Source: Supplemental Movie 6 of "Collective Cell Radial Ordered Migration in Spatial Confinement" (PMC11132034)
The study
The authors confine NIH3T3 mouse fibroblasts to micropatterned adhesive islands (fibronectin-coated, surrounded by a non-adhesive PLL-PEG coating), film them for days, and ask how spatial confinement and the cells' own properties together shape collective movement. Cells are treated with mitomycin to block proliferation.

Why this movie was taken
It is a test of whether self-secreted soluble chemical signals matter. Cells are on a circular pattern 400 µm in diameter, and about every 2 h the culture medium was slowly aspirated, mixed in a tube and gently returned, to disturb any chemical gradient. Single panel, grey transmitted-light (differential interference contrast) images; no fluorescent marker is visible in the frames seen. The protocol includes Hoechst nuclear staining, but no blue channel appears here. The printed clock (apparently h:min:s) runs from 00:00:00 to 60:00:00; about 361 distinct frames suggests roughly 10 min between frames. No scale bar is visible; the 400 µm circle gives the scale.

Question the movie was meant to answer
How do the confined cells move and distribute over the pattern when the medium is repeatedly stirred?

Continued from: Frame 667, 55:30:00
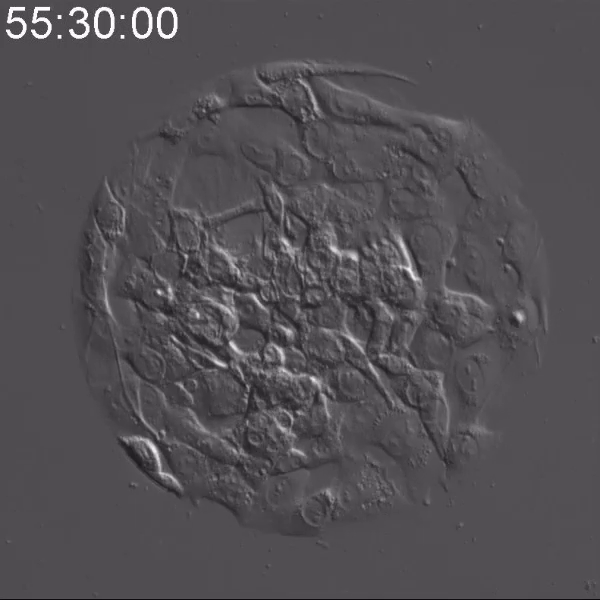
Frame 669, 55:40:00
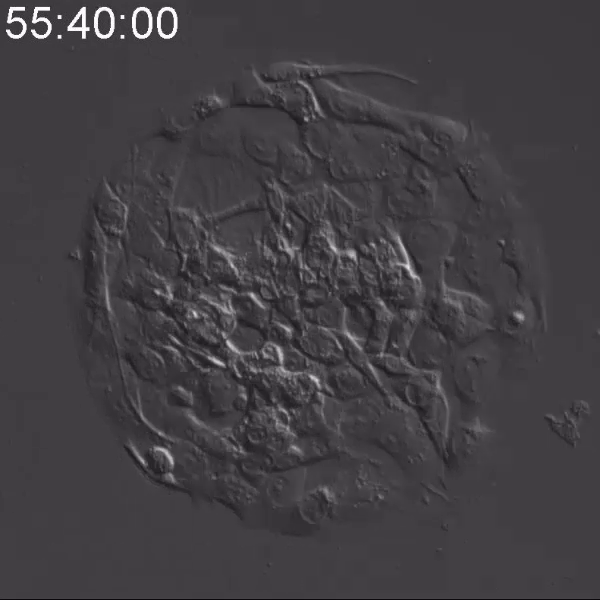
The fibroblasts are probably riding out another medium exchange, and one weakly held rim cell gives way. The transmitted light falls sharply and a large ragged clump appears over the non-adhesive surround beyond the right flank as smaller particles there disappear, about two and a half hours after the last suspected exchange.

The lower-left boundary cell, drawn out along the edge at 55:30, has rounded into a ball about 20 µm across. On its clockwise side a thin strand now lies along the rim, either part of the cell left behind or a second slender cell it had covered, and a small foot remains on the other side. Its cortex probably contracted after most adhesions let go, with shear perhaps helping. Its body shifts slightly back toward that foot, halting its clockwise creep. Early death or a division escaping mitomycin could look similar.

Inside the left flank, a small compact body now stands out, perhaps a retracted cell end, though changed focus makes flattening nearby uncertain. The tapered left-flank cell, the slender top process, the smooth central pocket and main cords hold, so strong anchorages again outlast the disturbance.

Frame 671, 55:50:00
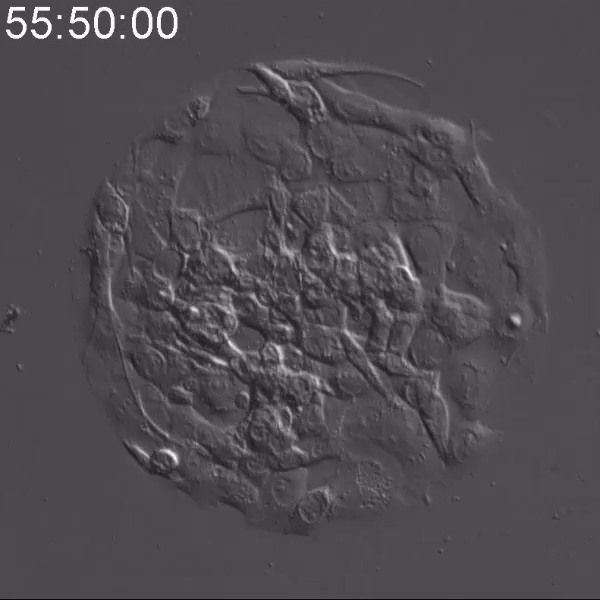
The fibroblasts bordering the upper-left pocket have probably lost a tension-bearing link, while the rest of the network holds. At 55:40 a dark, taut-looking edge joined the granular rim body to the broad cell at the top. By 55:50 that edge is gone, and the top cell is narrower, ending in two prongs that point back toward the body. Actomyosin contraction probably pulled its margin in while two adhesions held the prongs. Part of the old edge coincides with blocky compression, so the speed of this retraction is uncertain. The flat cells beneath remain spread.

The ragged clump beyond the right flank has gone and another lies beyond the left, so the medium was probably still moving or recently disturbed. The lower-left ball stays anchored by its foot and has not split, which neither establishes nor excludes division or death. The tapered left-flank cell, the slender top process and the main cords persist. Sharper focus makes the more defined upper-right rim and the smaller central pocket hard to judge.

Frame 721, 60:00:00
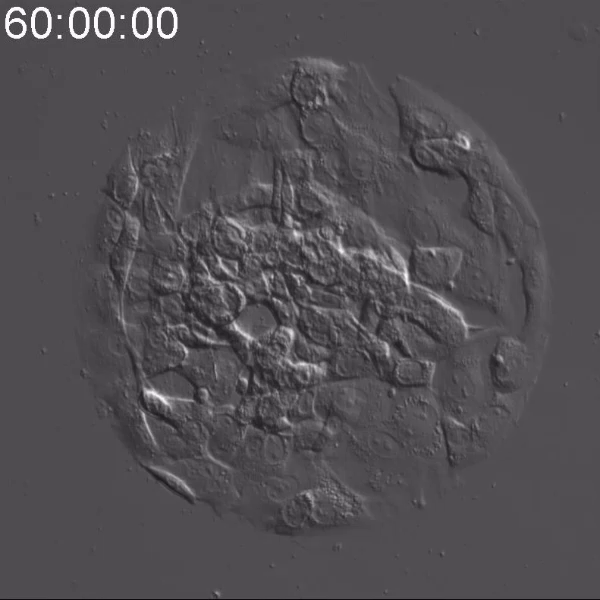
The interior fibroblasts finish the movie as one thick, contracted mass, with flatter cells around it and a few spindles still tracing the rim. The central pocket rounds out by 58:40 and stays open, probably because contractile cells ring it. The mass extends a straight-edged arm to the right, ending in a thin tether, while the lower-right cord shortens into a compact block as its anchorage gives way.

The slender top process separates from its neighbour by 58:00 and glides clockwise, so it was probably a separate spindle cell. On reaching the crowded upper-right rim it contracts from 59:00, becomes a ragged body projecting past the edge at 59:20, and is a small bright bead by 59:50, probably because its adhesions failed; early death would look alike. The upper-left granular column withdraws, leaving spikes that look like retraction fibres.

The lower-left ball moves off the rim and by 57:20 has become an irregular bright body at the end of the flank strand, so respreading or decline remains open; a thin spindle stays on the edge beside it.

Motion is weakly clockwise on average, about 1 µm/h and strongest on the right flank, not a sustained rotation. Clumping and edge guidance thus persist to the end of the stirring schedule, favouring contact, adhesion and tension, but this disc alone cannot exclude soluble cues.

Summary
NIH3T3 fibroblasts grip fibronectin through integrins, crawl by actin protrusion and pull on neighbours with actomyosin, while the non-adhesive surround keeps them on the disc. At 00:00 they form a gappy, mostly single layer with a well-populated rim. Through about 17 h they fill gaps, exchange neighbours and form temporary alignments, while the boundary repeatedly breaks and reseals. By 33:20 thick clumps stand beside thin, widely spread cells. Interior cells condense into cords by 40:50, a branched network by 46:10 and a fused central mass by 53:00, with a mean inward drift of about 1–1.5 µm/h during most of the movie after 9 h. At 60:00 that mass surrounds a small pocket, with flat cells outside and a few spindles along the rim. Tethers form, thin and fail throughout, probably because contractility is balanced against a few strong anchorages. Rim spindles glide along the edge, stop or reverse. Only from about 27 to 33 h do all flanks share a slow counterclockwise creep, 2–3 µm/h, which then fades. With division blocked, migration, contraction and some cell loss probably account for most of the redistribution.

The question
Under repeated stirring, the fibroblasts move locally and intermittently, spindles follow the edge, and over two days many cells gather into an interior mass while flatter cells occupy the periphery (compare 00:00, 33:20, 53:10 and 60:00). Abrupt dimming, often about 2.2–2.5 h apart and sometimes with particles swept away, probably marks the exchanges. Most anchored cells hold their places across them, though border cells retract suddenly near 05:40, 16:40 and 55:40. In the unstirred companion (Movie S1), cells also gather centrally: nuclei within half the disc radius rise from about a quarter to more than half of the total nuclear area by 60 h, mostly after 25 h. Stirring therefore does not prevent the redistribution, so a stable soluble gradient seems unnecessary. The unstirred rim empties more completely, but these are single discs with different starting cultures, so a modest effect of stirring cannot be judged. Gradients rebuilt between mixings, uniform secreted factors and matrix-bound cues also remain possible, and gradient loss is not shown directly.

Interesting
1. The sheet separates into a thick mass and thin cells, most clearly after 33:20. This could resemble tissue dewetting, with contractility and cell–cell adhesion overcoming substrate adhesion. In rat embryonic fibroblasts, condensation is similarly linked to both, although 3T3 cells are usually described as weakly adherent to one another (PMC8478414). In the Ca2+-free companion (Movie S7), cells form no comparable central mass by 60 h, which fits a role for cadherins, though calcium loss has other effects. I am fairly sure of the clumping, less so of the mechanism. Traction microscopy, confocal height maps, and blebbistatin or N-cadherin blockade would test it.

2. Many peripheral cells look very broad, with large, visible nuclei, by 53:10–60:00. Low-dose mitomycin can make human fibroblasts flat, enlarged and senescent (PMC7310836), although flattening into freed space would look similar. My confidence is low. Nuclear volume, DNA content, p21 and senescence-associated β-galactosidase could be measured over time, with a different proliferation block for comparison.

3. The left-rim spindle glides clockwise by about 60 µm, then counterclockwise by about 150 µm between 27 and 46 h, then stalls, compacts, creeps briefly back and rounds up. The edge may supply an axis without a direction, leaving contacts or spontaneous repolarisation to choose it. I am moderately confident. Sparse nuclear labelling with a polarity reporter, and single cells on ring patterns, would separate these causes.

